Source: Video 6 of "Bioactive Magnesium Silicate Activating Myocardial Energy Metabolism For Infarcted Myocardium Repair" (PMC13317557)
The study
The authors mix magnesium silicate particles of three shapes into a gelatin methacryloyl (GelMA) hydrogel, print it with heart muscle cells isolated from 1–3-day-old Sprague-Dawley rats, and test how particle shape and amount affect the cells and the patches.

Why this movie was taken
It is part of the test of patch function after 7 days of culture; a companion movie shows day 4. Patches were loaded with a calcium indicator from a calcium assay kit (green, brighter when calcium rises) and filmed on a fluorescence microscope. Seven labelled panels: top, GelMA without particles; middle row, 2% particles by GelMA mass; bottom row, 4%. Left to right in both rows: irregular particles (IR), nanospheres (NS), nanotubes (NT). Each patch is a printed porous grid with a designed filament spacing of 1.2 mm. No clock or scale bar is printed, and the frame interval is not stated. The panels may not be synchronised with one another.

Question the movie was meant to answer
How does the calcium signal behave over time across each patch, and does it differ with particle shape or amount?

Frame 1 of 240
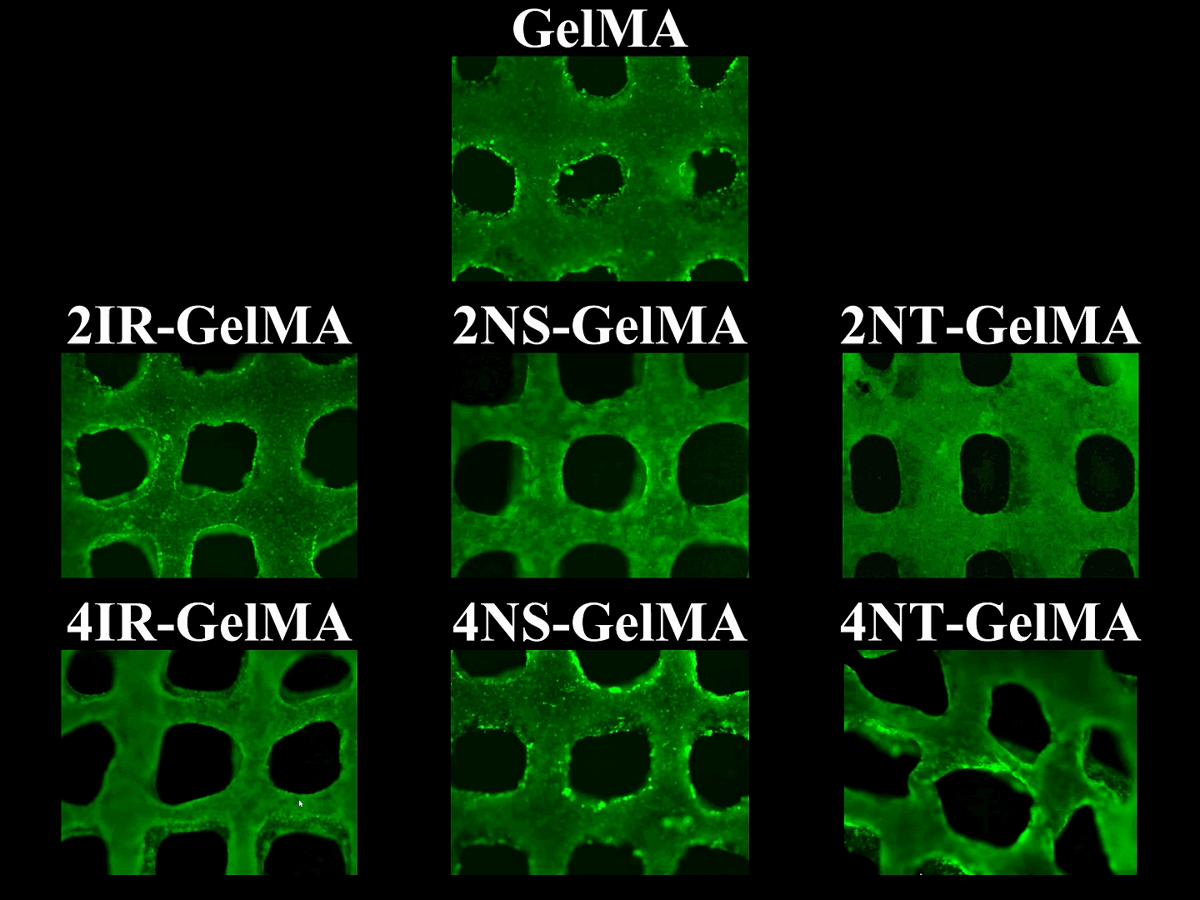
Each patch is a printed GelMA lattice carrying neonatal rat heart cells, which after 7 days may have joined into electrically coupled tissue. In such cardiomyocytes generally, an action potential opens L-type calcium channels, the entering calcium triggers release from the sarcoplasmic reticulum through ryanodine receptors, and the myofilaments contract; SERCA and the sodium-calcium exchanger then clear the calcium. Gap junctions pass excitation onward, so well-coupled tissue should brighten almost in unison, while poorly coupled cells flicker separately or stay quiet. The movie asks whether particle shape or dose changes that rhythm and its spread.

At this moment every patch carries indicator signal along its filaments, so dye-loaded cells are probably present throughout, but one frame cannot separate resting calcium from a transient. Bright puncta line the pores in GelMA, 2IR and 4NS. They are roughly 50 to 80 µm wide if the lattice kept its designed 1.2 mm spacing, so they are probably small clusters rather than single cells, gathered at the filament surface where oxygen and medium are best supplied. Signal is more even in 2NS, 2NT and 4IR, as a continuous cell layer, or out-of-focus cells, would give. The 4NT lattice is skewed, with bright strands along its struts; cell traction may have deformed it, though printing or handling could too. Brightness between patches also depends on dye loading and exposure, so the informative measure is change within each patch.

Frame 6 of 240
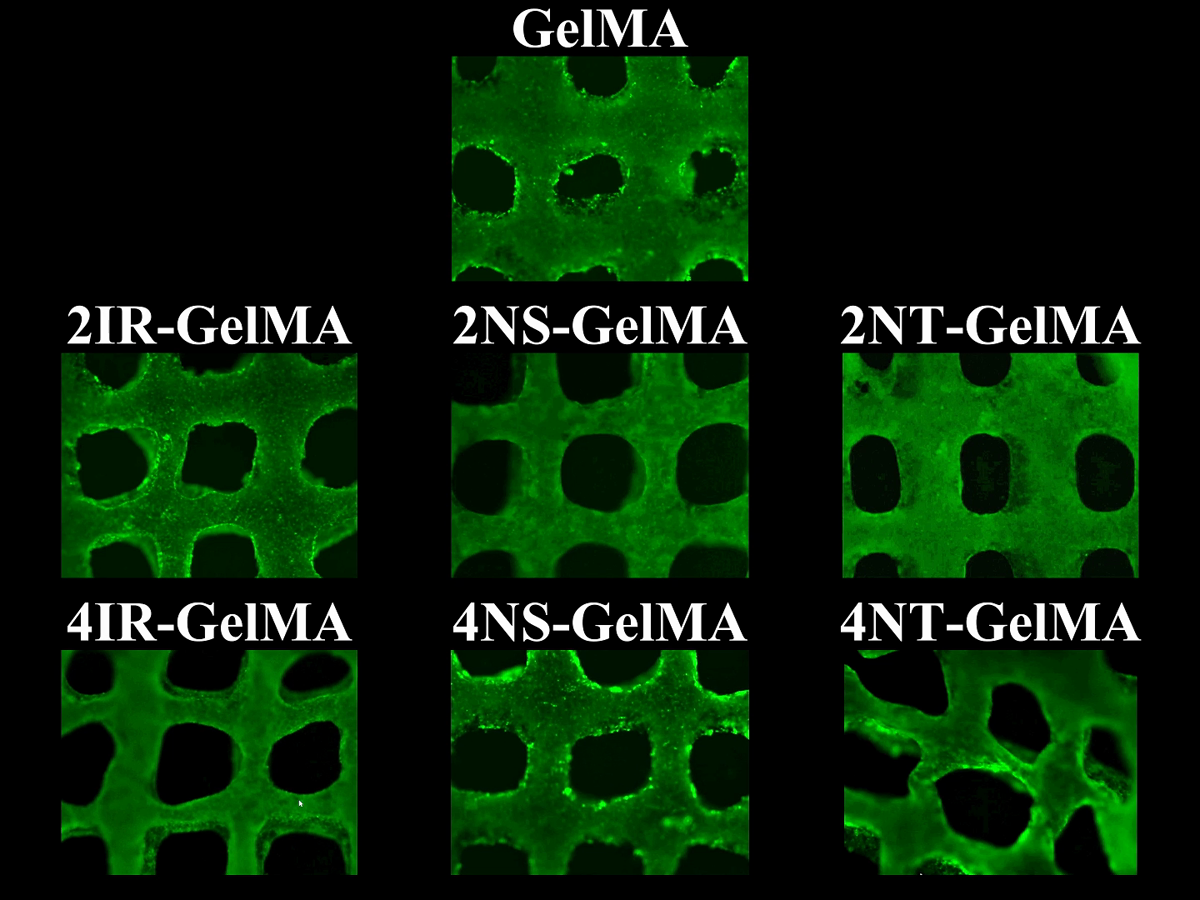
The 2NS cells are finishing a beat, and it crosses the patch as a front. Around the lower pores signal is already falling by frame 3, while cells along the upper struts are still at their peak; by frame 4 the whole lattice is dimming, as SERCA pumping calcium back into the sarcoplasmic reticulum, helped by the sodium-calcium exchanger, would produce. That order argues against an illumination change, which would dim every strut together, and suggests excitation passing from cell to cell.

The 4NS cells also opened in mid-beat. Most of that patch falls after frame 3, but cells on its left flank rise only between frames 1 and 4, so they were the last to be excited. In GelMA, calcium rises along the filament above the right-hand pore by frame 5, the start of a local or spreading response. Cells beside the lower left pore of 2NT rise at frame 6.

4IR dims slightly, perhaps the tail of an earlier transient. 2IR stays low and 4NT stays steadily bright, which could be a held high phase; this interval is too short to call either silent.

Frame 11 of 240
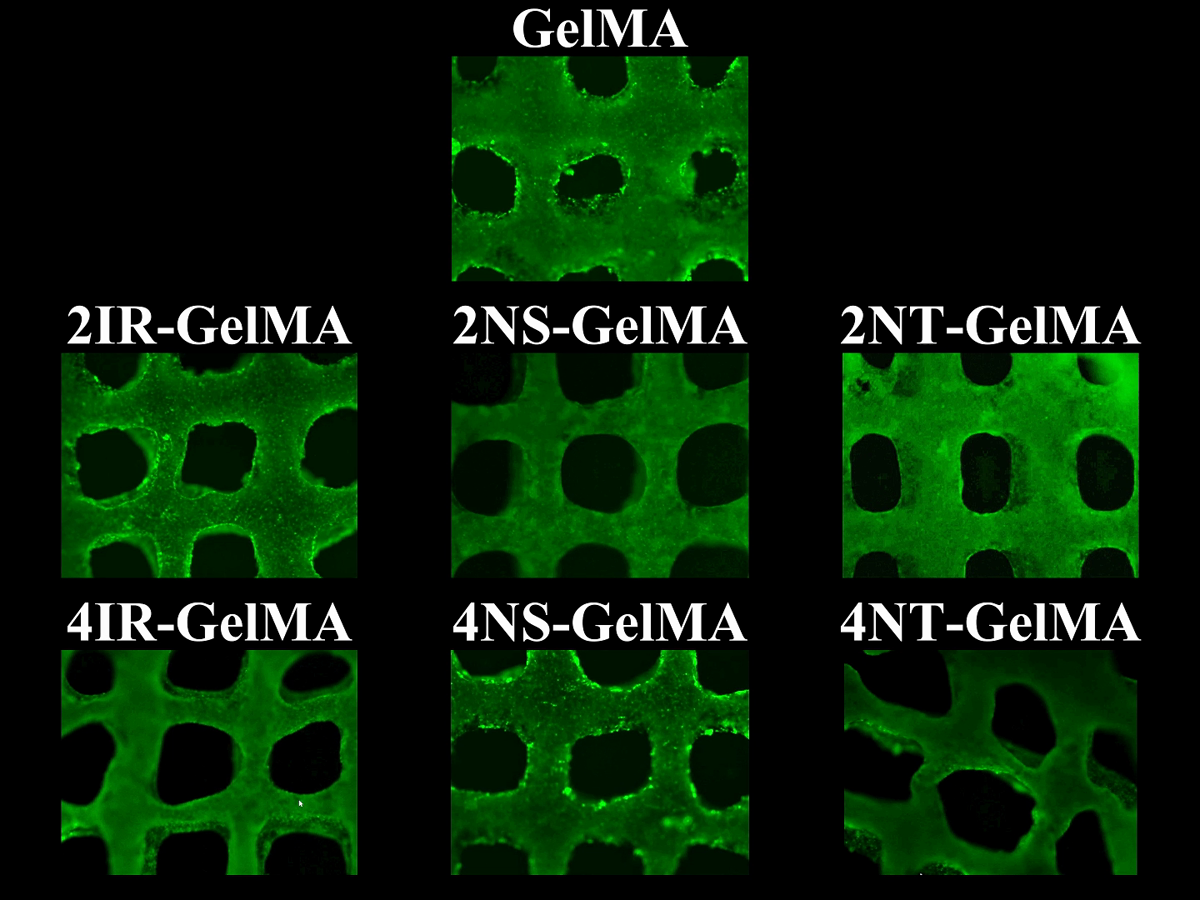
The 4NT cells now come down from a beat: indicator signal drops across all visible struts, mostly between frames 6 and 8, then stays low. Its bright strands dim with the rest, so the opening view caught raised calcium there too, rather than a steady state. The lattice also shifts as the signal falls, most clearly where struts meet beside the central pore. Myofilaments releasing tension as calcium leaves troponin C would allow such recoil, though movement through focus could add to the dimming. The 2NS struts shifted slightly with their own fall, so calcium may be coupled to mechanical work in both patches.

The 2NT cells complete a transient: the rise that began beside the lower left pore at frame 6 fills the patch by frame 8 and is fading by frame 11. In GelMA the calcium rise is spreading, along the upper filament toward its left end and, by frame 11, into the filament below the right-hand pore. Slow spread of this kind suggests weakly coupled cells passing excitation on. Cells at the right-hand pore rims of 2IR and beside the left-hand pore of 4IR start to rise by frames 9 to 10, and 4NS continues to clear calcium.

Since panels may not be synchronised, differences in onset between patches say nothing about particle effects.

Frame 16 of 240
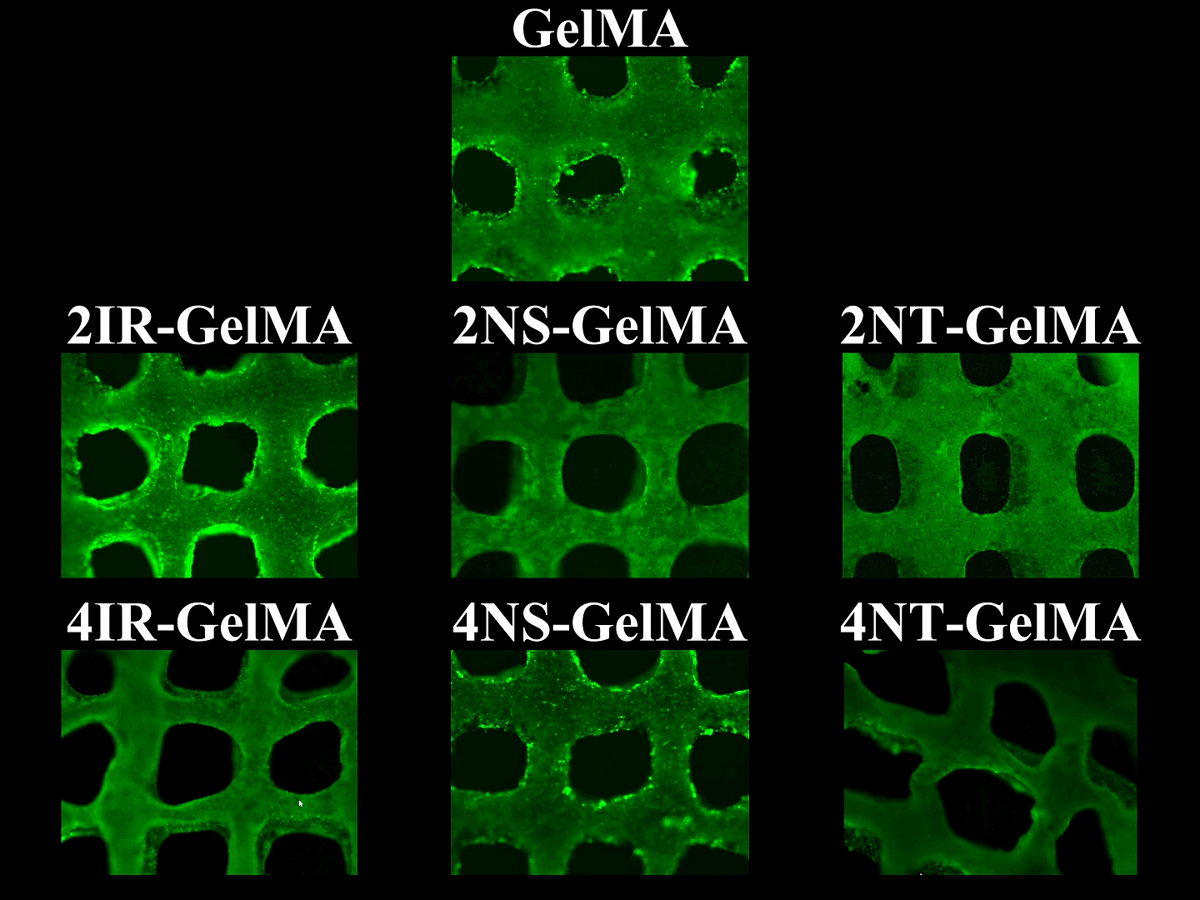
The 2IR cells now show their first patch-wide calcium rise. It begins at the right-hand pore rims, has advanced by frame 12 and fills the remaining lattice by frames 14 to 15. Signal climbs most around the pores, where thin rims become broad bright bands, but filament interiors rise too, by roughly a fifth, so embedded cells take part and the surface cells respond more strongly. Better supply or coupling at the surface could explain that, though rim cells moving into focus could contribute. Spread over several frames points to conduction from a starting site, slower than in the 4NT or 2NS patches.

The GelMA cells complete a similar spread: the lower filaments join by frame 13, so nearly the whole patch is raised by frame 15, including cells flanking the right-hand pore. Cells without particles are therefore excitable and connected, only slowly recruited.

2NS cells fire again, around the lower and left-hand pores by frame 14 but not yet at the upper right corner, a second front from the same side as the first. In 4IR the rise is still limited to the strut beside its left-hand pore. 2NT returns to rest, while 4NS and 4NT stay low.

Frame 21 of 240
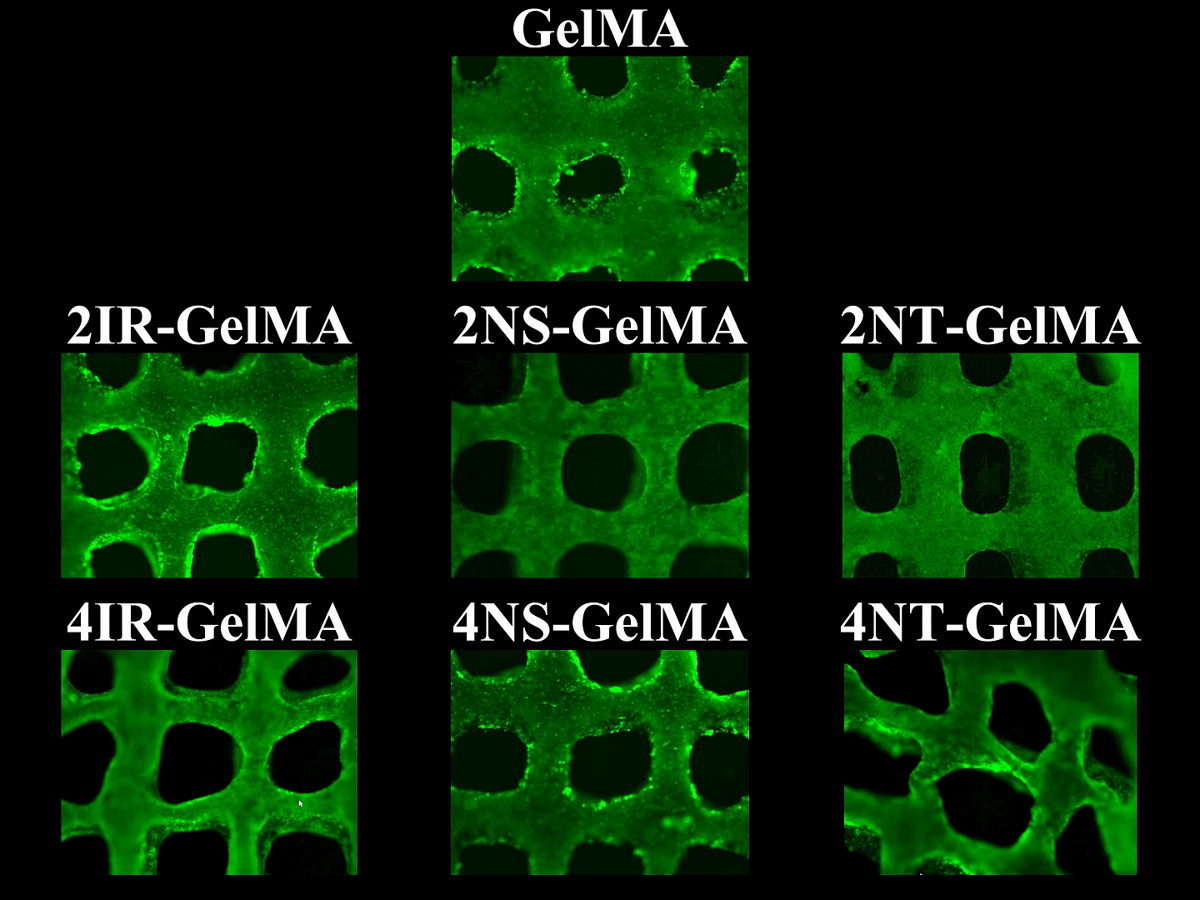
The 4NT cells fire a second calcium transient. Signal is still low at frame 18, jumps by frame 19 across the struts left of and above the central pore, and by frame 20 fills those below and to its right. Such a steep rise fits L-type entry triggering sarcoplasmic reticulum release, and the short delay across separate struts suggests well-coupled cells excited from one side. The lattice shifts with the rise by about 3% of the pore spacing, roughly reversing the earlier recoil. Calcium binding troponin C and engaging the myofilaments would do this, so the case for a beating patch is stronger, although sharper strands show that movement into focus adds to the brightening.

4IR fires too: the rise that started beside its left-hand pore reaches the middle strut by frame 18 and the right-hand struts by frames 18 to 20, a slow wave recruiting the whole patch. 4NS cells brighten above and right of the central pore at frame 21, the start of another beat. 2NS reaches its peak at frame 17 and falls from frame 20, completing a beat about 15 frames after the last. 2IR and GelMA are past their peaks by frame 21, as expected when SERCA and the exchanger remove calcium. 2NT is near rest except for a new rise beside its lower left pore.

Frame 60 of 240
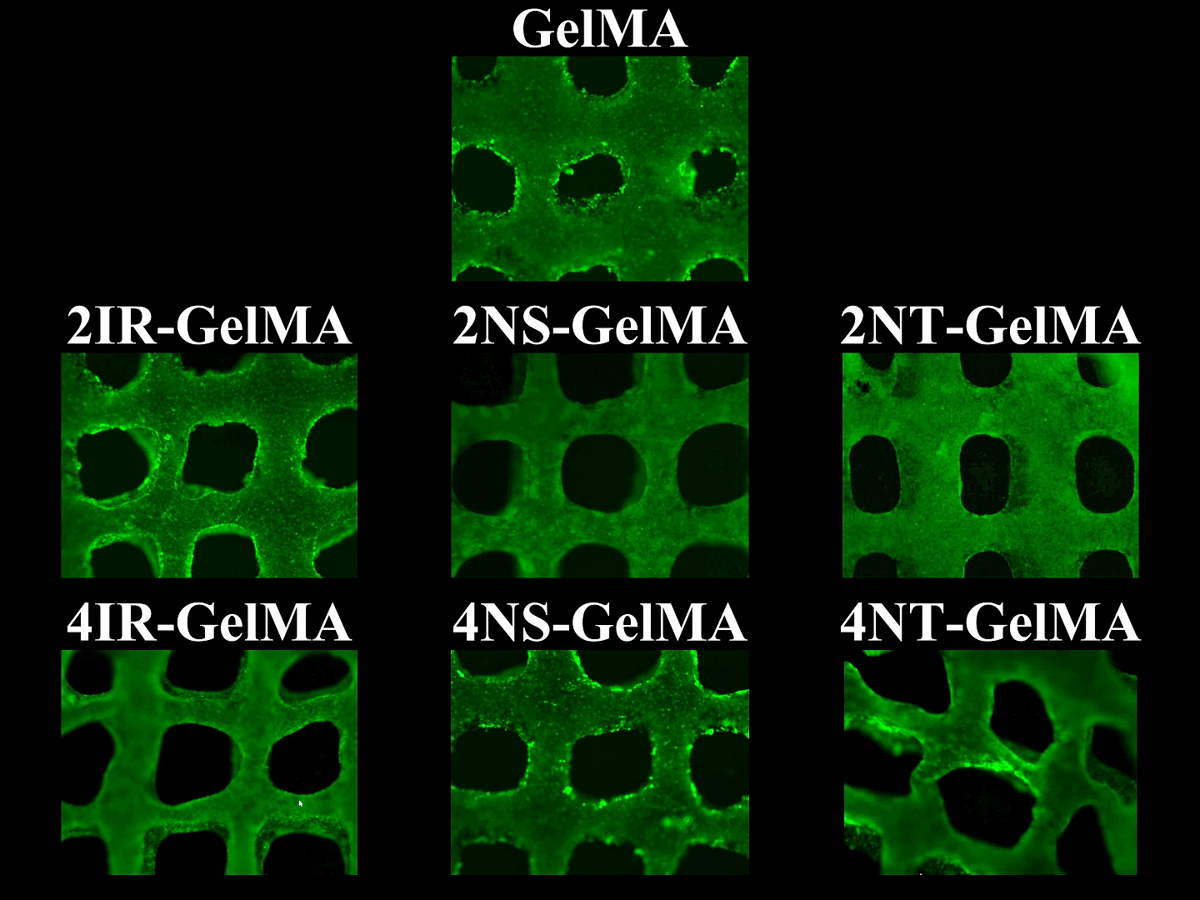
The 4NT cells keep beating with a repeatable calcium cycle of about 20 frames. A small early rise in the struts left of and above the central pore at frame 38 is followed by a jump through the lattice at frames 42 to 43, a decline to a low by frame 57, and another jump by frame 60. A steep rise and slower decline fit rapid sarcoplasmic reticulum release followed by slower removal by SERCA and the exchanger. The strut junctions have already moved at frames 38 and 58, before their own signal rises, so cells excited earlier probably pull on them.

The 2NT and 2NS cells run at a similar, faster pace. 2NT fires at frames 23, 36 and 51, and 2NS at frames 31 and 46, each time starting near its lower left pore and filling the patch within a few frames. Both look paced by a stable site.

The other patches are active but less regular. 4NS beats at about frames 23, 36 and 48, without its left flank, where excitation probably fails to conduct. GelMA fires a second slow wave between frames 34 and 43, again starting above the right-hand pore. 4IR repeats its wave from the left between frames 34 and 45. 2IR rises again around frames 28 and 40 to 46, then fades.

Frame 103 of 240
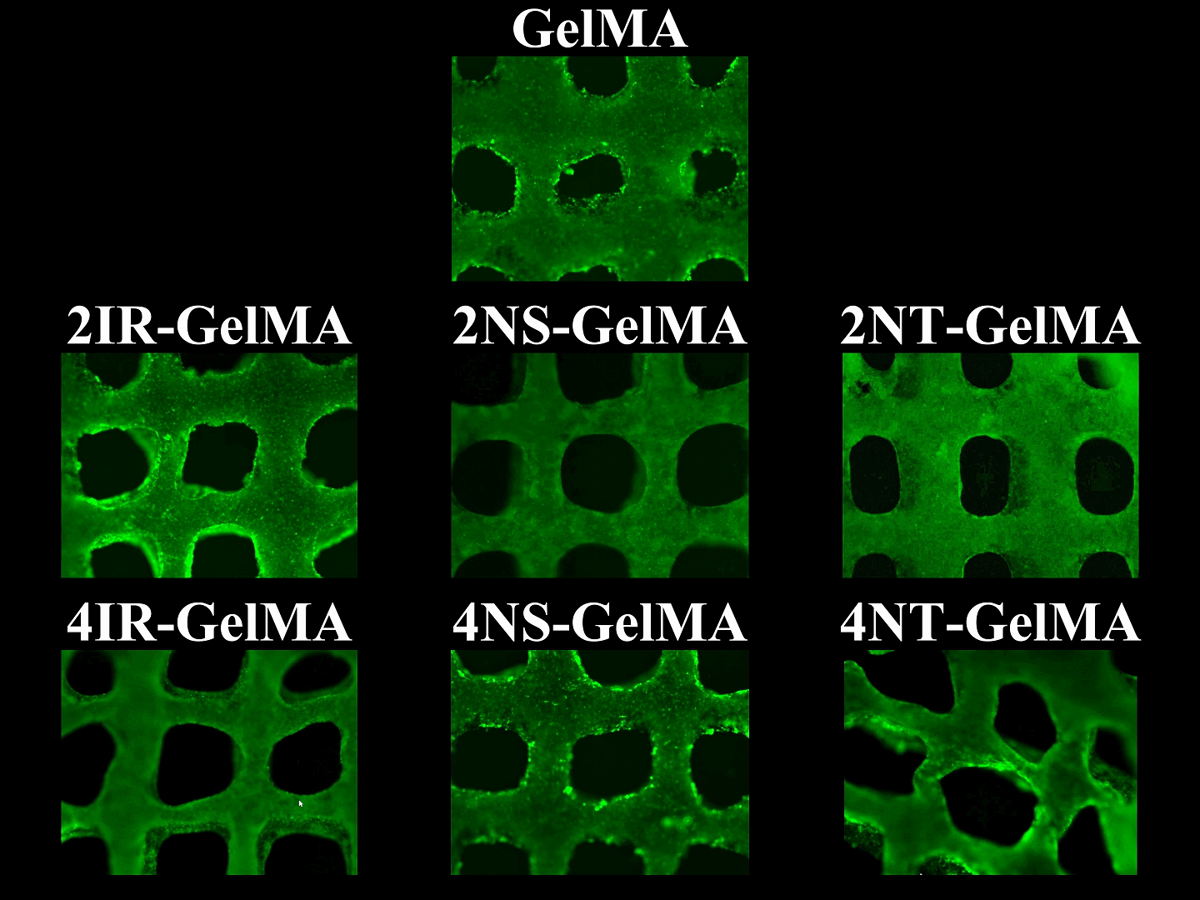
The 4NT and 2NT cells sustain their rhythms without rundown. 4NT completes the beat of frame 60, fires again at frame 81, falls mostly by frame 88, reaches its low near frame 95 and fires at frame 101, after an early rise left of and above the central pore at frame 97. The fast drop followed by a slow tail fits prompt calcium reuptake and then residual clearance. Its resting lattice does not return to quite the same place: by frame 95 the struts have crept a few hundredths of the pore spacing to the right. Gel remodelling by cell traction or simple drift could do this.

2NT fires at frames 68, 82 and 96, and 2NS at frames 62, 77 and 94 across its struts, so their pacing remains similar. 4NS beats at frames 65 and 90; the second follows a longer pause and this time includes the left flank, as expected if those cells need longer to recover before they can be excited.

GelMA fires a wave at frames 68 to 72 that starts left of the central pore, opposite to before, so its initiating site has moved. 2IR fires at frames 71 to 72 and again at 102 to 103, when cells below the central pore lead. 4IR falls silent, a long pause showing that its pacemaking is intermittent.

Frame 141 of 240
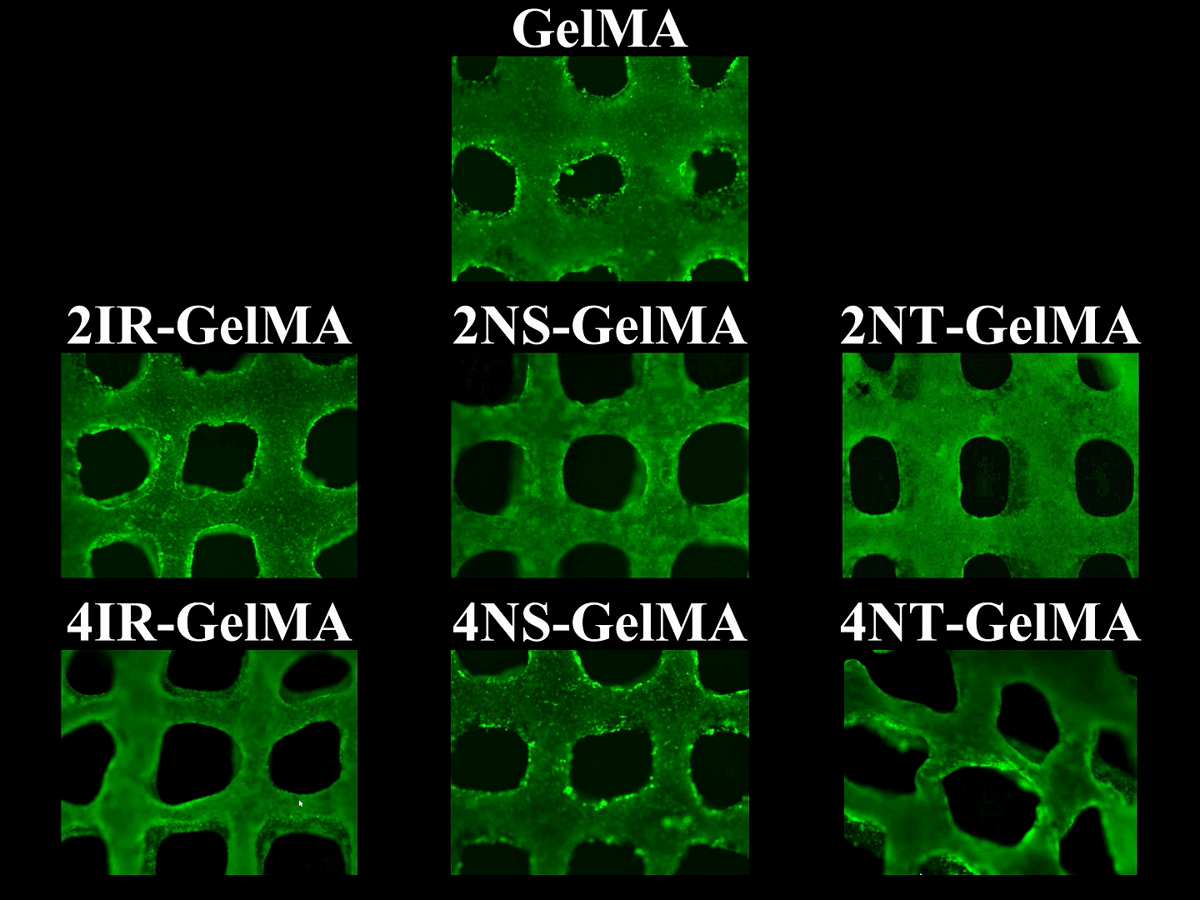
The 4NT cells keep a stable rhythm: they fire at frame 118, fall mostly between frames 126 and 129, reach their low by frame 136 and rise again at frames 139 to 140. Intervals of about 17 and 22 frames average to the earlier spacing, and peak and resting signal stay nearly constant. Each beat's released calcium is therefore probably being fully recovered into the sarcoplasmic reticulum or extruded, without progressive overload. The resting lattice continues to creep in the same direction, so the mechanical state is changing slowly even though the calcium cycle is not.

The 2NS cells fire at frames 107, 123 and 138 to 140, and 2NT at frames 111, 125 and 140 to 142. Both patches repeat a spread from the lower left, supporting a fixed pacing region and good coupling.

GelMA shows a clearly staggered wave: the lower filaments rise at frames 106 to 110, the upper ones only at 116 to 118, and the regions fall out of step afterwards. 4IR resumes after its pause with a wave from the left-hand pore at frame 107 to the far struts by 116, and its left strut fires again at frame 140. 2IR rises a second time between frames 117 and 123, then fades. 4NS beats at frame 108 and is quiet after that.

